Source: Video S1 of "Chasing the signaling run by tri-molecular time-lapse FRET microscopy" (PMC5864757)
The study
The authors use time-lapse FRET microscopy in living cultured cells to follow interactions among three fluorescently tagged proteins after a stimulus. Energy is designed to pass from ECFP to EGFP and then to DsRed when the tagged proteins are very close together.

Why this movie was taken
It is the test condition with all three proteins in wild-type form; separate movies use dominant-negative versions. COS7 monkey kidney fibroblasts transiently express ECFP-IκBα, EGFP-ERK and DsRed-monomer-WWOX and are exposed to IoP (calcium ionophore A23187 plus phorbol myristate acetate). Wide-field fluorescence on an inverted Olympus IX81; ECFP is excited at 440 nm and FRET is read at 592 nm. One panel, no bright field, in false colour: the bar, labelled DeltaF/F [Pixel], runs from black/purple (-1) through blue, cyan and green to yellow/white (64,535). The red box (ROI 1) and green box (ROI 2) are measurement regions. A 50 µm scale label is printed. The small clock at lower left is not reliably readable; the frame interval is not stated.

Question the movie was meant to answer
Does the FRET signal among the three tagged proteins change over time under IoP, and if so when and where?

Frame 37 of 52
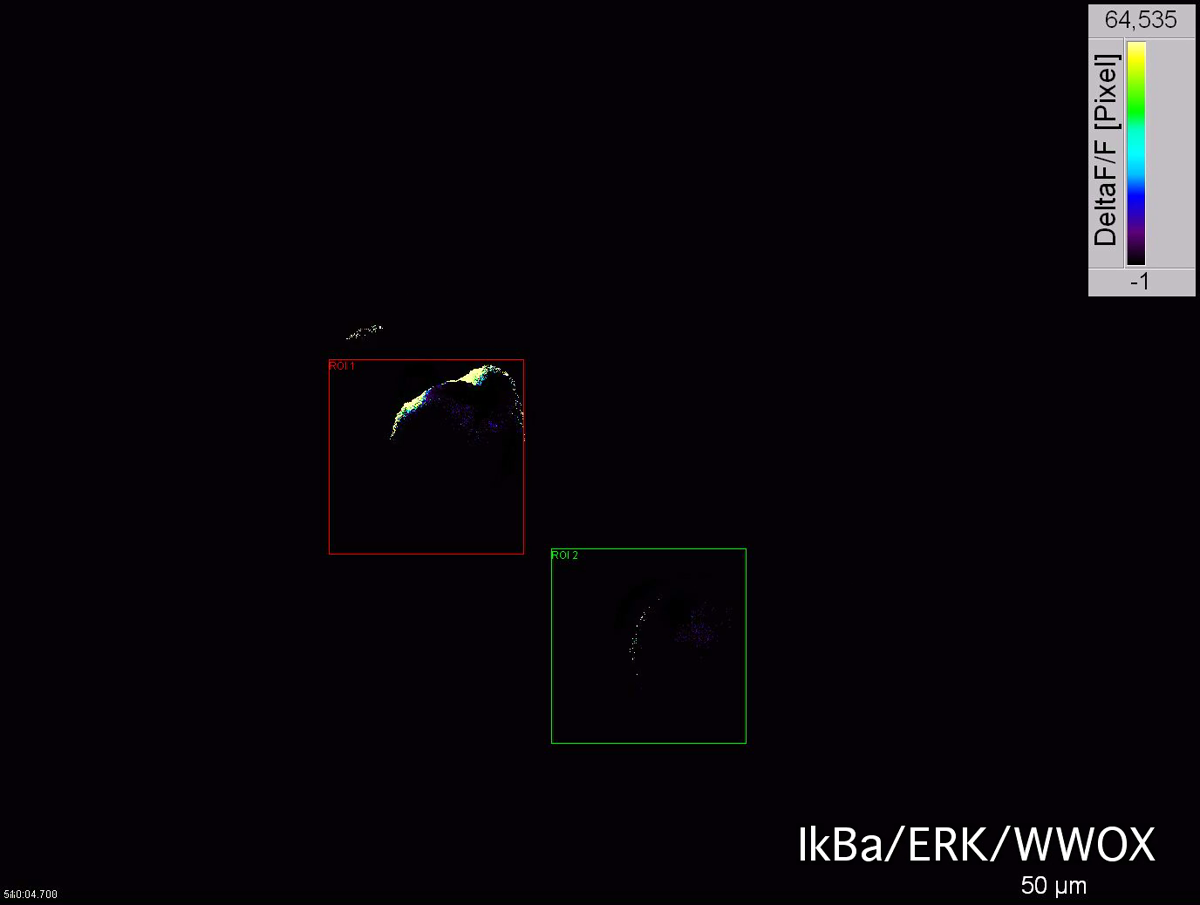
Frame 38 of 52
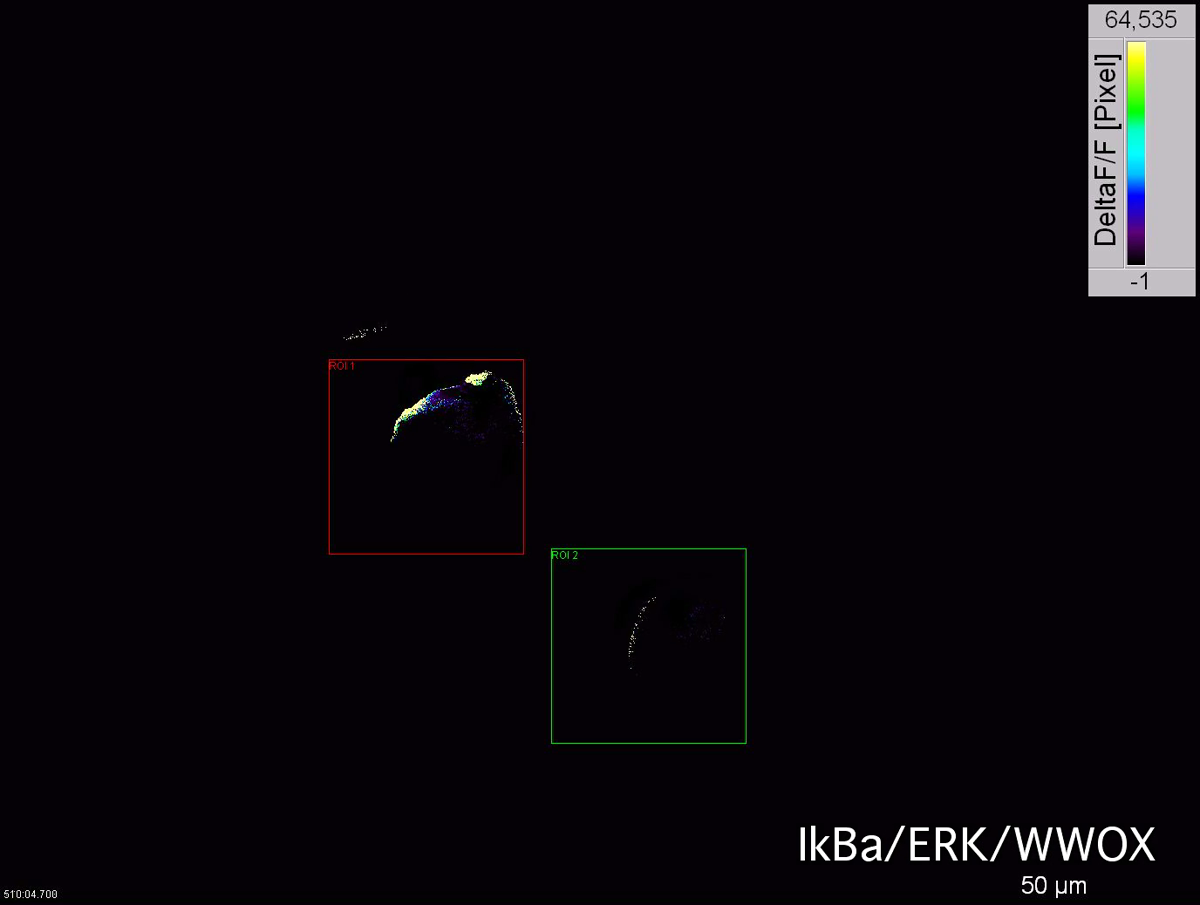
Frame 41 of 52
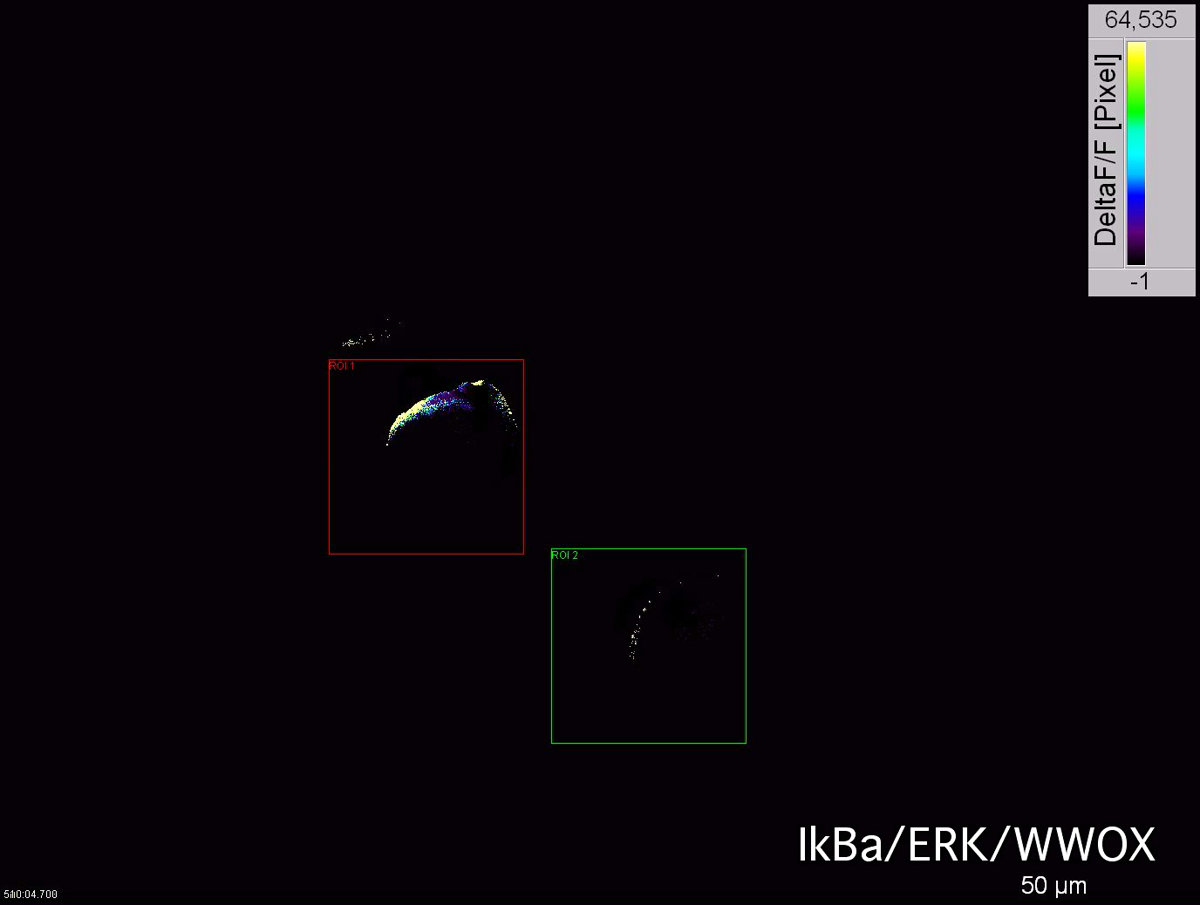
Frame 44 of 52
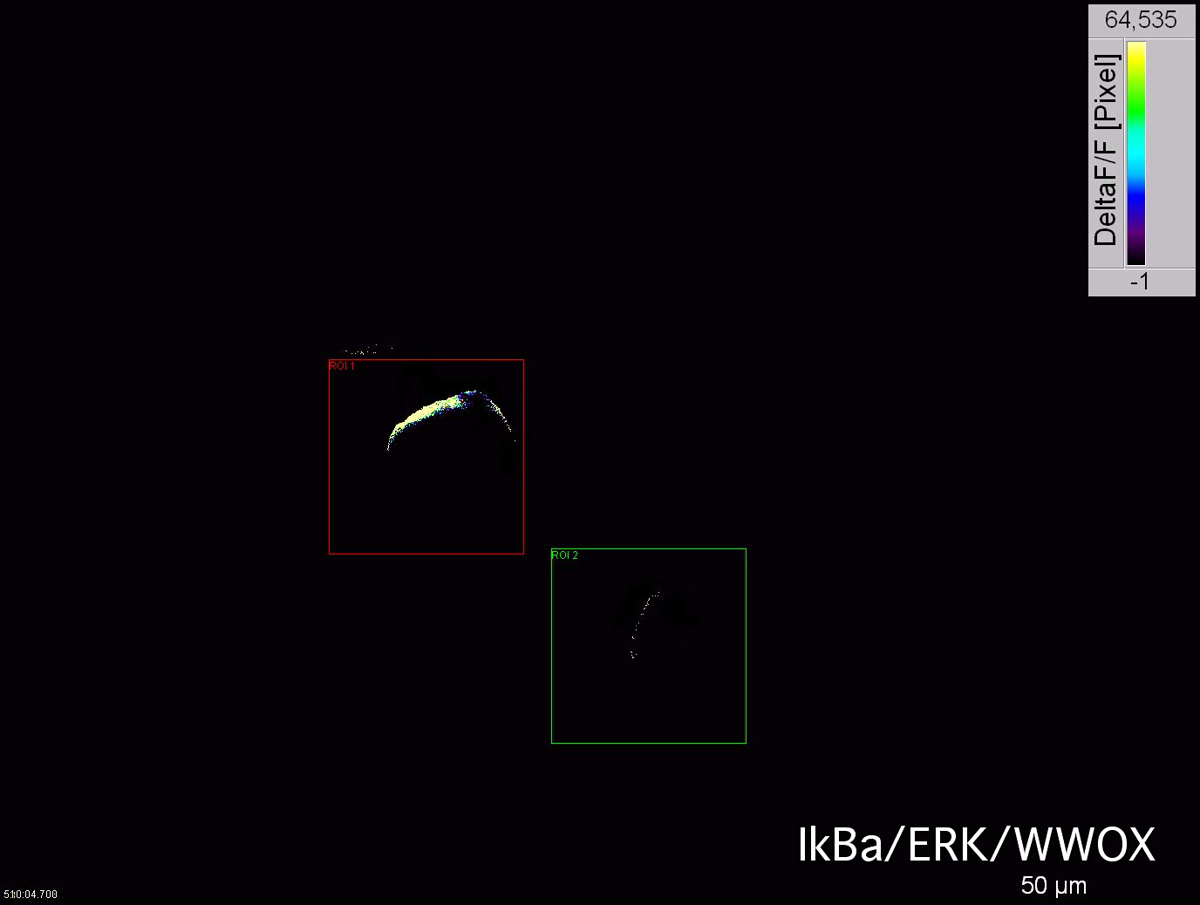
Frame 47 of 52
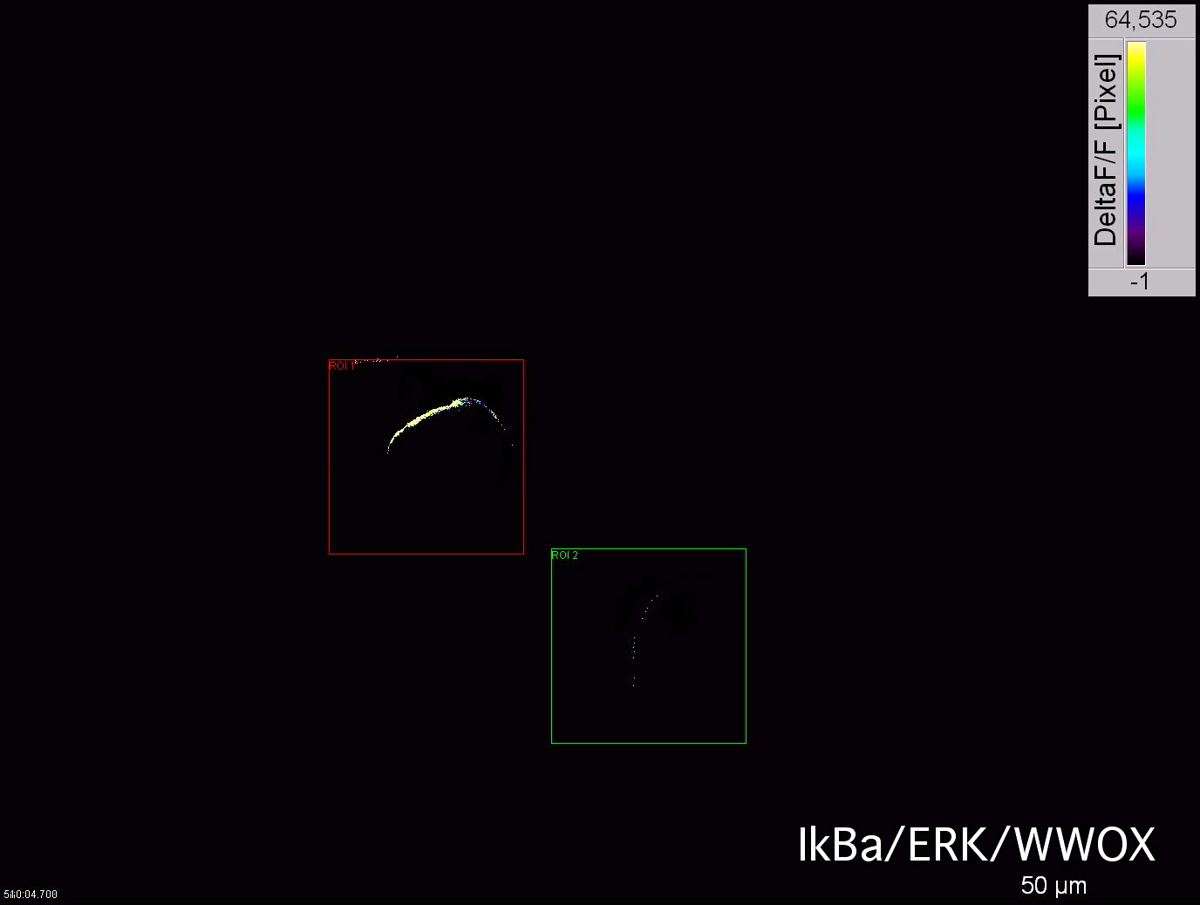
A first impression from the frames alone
A FRET-positive rim moves with the withdrawing margin into ground that should have been inside the cell. Seen: late in the movie the ROI 1 upper band and right-hand border lie inside the outline lit at frames 4-12, yet they still read near-maximal. The vacated dome core stays below baseline, as expected where the cell has left. The ROI 2 arc also shifts slightly toward its concave side. The notes explain saturated edges by cells moving over empty, dim pixels. A withdrawing edge crosses ground the cell already occupied, so that account needs a further condition: the interior just behind the opening margin must have had almost no baseline readout. Inference: the readout may be concentrated in a narrow rim from the start and carried with the edge. The rim could be a cortical IκBα/ERK/WWOX pool or simply a thickened, heaped edge. Another possibility is that the fluorescent body lies on the other side of the line from where the notes place it.

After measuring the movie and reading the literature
FRET edge line present early, brightened by baseline
In both measured cells a thin line of FRET readout is already present at the start and later shifts with what is probably the cell edge; its sudden brightening coincides with the end of the three frames that serve as the baseline, so the movie cannot say whether the three proteins bind more at the edge.

The cause of the rim cannot be tested here: the movie has no raw channels, bright field or volume marker. What can be tested is where the line is, when, and what the display does to it.

The movement is real but later than stated. At frames 44-51 the upper ROI 1 edge lies mostly inside the frame 9-12 outline, by up to 28 px on the left. At frame 37 its middle and right lie outside by about 20 px, because a lobe pushed out from about frame 18 and withdrew only afterwards. In ROI 2 the arc moves inward by about 24 px and fades, and a patch on its concave side moves the same way. That favours a cell on the concave side, inferred from one cell.

The sudden brightness has a display cause. In 2 of 2 cells, frames 1-3 already contain a faint rim, and its pixels in one frame avoid or go dark in the others. None of 47 later three-frame sets shows that pattern in either cell, so frames 1-3 are very probably the baseline. At frame 4 the display jumps to saturation, yet its bright pixels sit within about a pixel of the frame-3 rim. A narrow rim from the start, as the reader inferred, is therefore supported for corrected FRET.

The next step, that later saturation reflects low baseline under the moved rim, is only moderately supported. In ROI 2 nearly all late saturated pixels lie off the starting footprint. In ROI 1 the fraction off it (about 80%) is close to what area alone predicts (76%). Lit pixels saturate more outside the footprint in 47 of 49 ROI 1 frames, but the gap is small, ROI 2 shows it in 5 of 11, and many lit pixels inside still saturate. Compression blur may explain this; a real signal rise is not excluded. An empty interior baseline, moreover, would mean zero corrected FRET, not lack of protein.

A cortical protein complex, a thickened edge and an edge error in corrected FRET all remain. The dnERK movie has a collapsed colour bar. The dnWWOX movie has signal and a stationary arc, almost all outside its measurement boxes.

Fig. 1b prints the displaced line and Fig. 3f fits its time course; the passages read discuss neither rim nor baseline. False edge signal from small denominators is known, in COS7 too (PMC8418531). Biological interest is low. The onset at frame 4 should not be read as complex formation.

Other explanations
Origins of the rim (all compatible with the baseline account):
1. True cortical IκBα/ERK/WWOX pool. For: rim from frame 1 in 2 of 2 cells. Against: no donor, acceptor or thickness normalisation; dnWWOX movie S3 still has an arc. About 12%.
2. Edge-generated corrected FRET (thickness heaping, channel misregistration, bleed-through error). For: one-sided crescents; ROI 2 at about 80-180°, S3 arc also upward. Against: the outside fleck curves the opposite way, and inner patches appear, so one fixed shift is insufficient; no channel image tests it. About 45%.
3. Mixture or undecidable: about 43%.
Alternatives to the account:
4. Cell body on the other side of the line, advancing into empty ground. For: easily gives a low baseline. Against: ROI 2 patch co-moves on the concave side. Not excluded for ROI 1. About 15%.
5. FRET newly induced at the margin by IoP. Against: rim already in frames 1-3; decoded ROI 2 mean falls and ROI 1 ends low (1458 at frame 20, 1489 at frame 44, 592 at frame 52). For: ROI 1 does rise between frames 5 and 20 and again to frame 44, and saturation inside the footprint could include a real rise. About 15% as a contributor.
6. Stage drift or noise: under 3%, different directions and continuous traces. Focus change as a brightness contributor: untestable.

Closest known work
Nearest opened: PMC8418531. Background subtraction and division by small numbers produce falsely high ratios at cell edges, shown in COS7; it also recovers a real narrow Asef rim. Same: edge-located inflation by a small denominator. Differs: spatial channel ratio there, temporal per-pixel baseline with a moving edge here. What is left as new is only the diagnosis for this movie, that frames 1-3 act as baseline and already contain the rim.
PMC8211909 (opened): same group and same three tags in MEF and MDA-MB-231 cells, with the FRETc formula; passages read do not report a moving rim.
PMC5864757 (source, opened): prints the line, does not discuss it in passages read.
PMC6895976 (not opened, abstract only): WWOX partly at the cell membrane.
Ref. 13, the original data paper, was not found.

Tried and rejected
A check intensity table used wrong boxes: not used. A check baseline-support map was too broad (compression blocks) and put 51-69% of saturated ROI 1 pixels of frames 41-51, and most ROI 2 ones, inside it; this speaks against a strict zero baseline, and the narrower frame 1-3 footprint replaced it. A check exclusivity test was contaminated by labels; redone in a check and controlled with 47 later triples in a check. The ROI 1 off-footprint fraction was rejected as evidence because area alone predicts it. Bar arithmetic withdrawn. ROI 2 circle fits poor in frames 20-31 (rms 4-10 px), not used. Single fixed channel shift: the fleck curves the other way. S2 as a negative control: display collapsed.

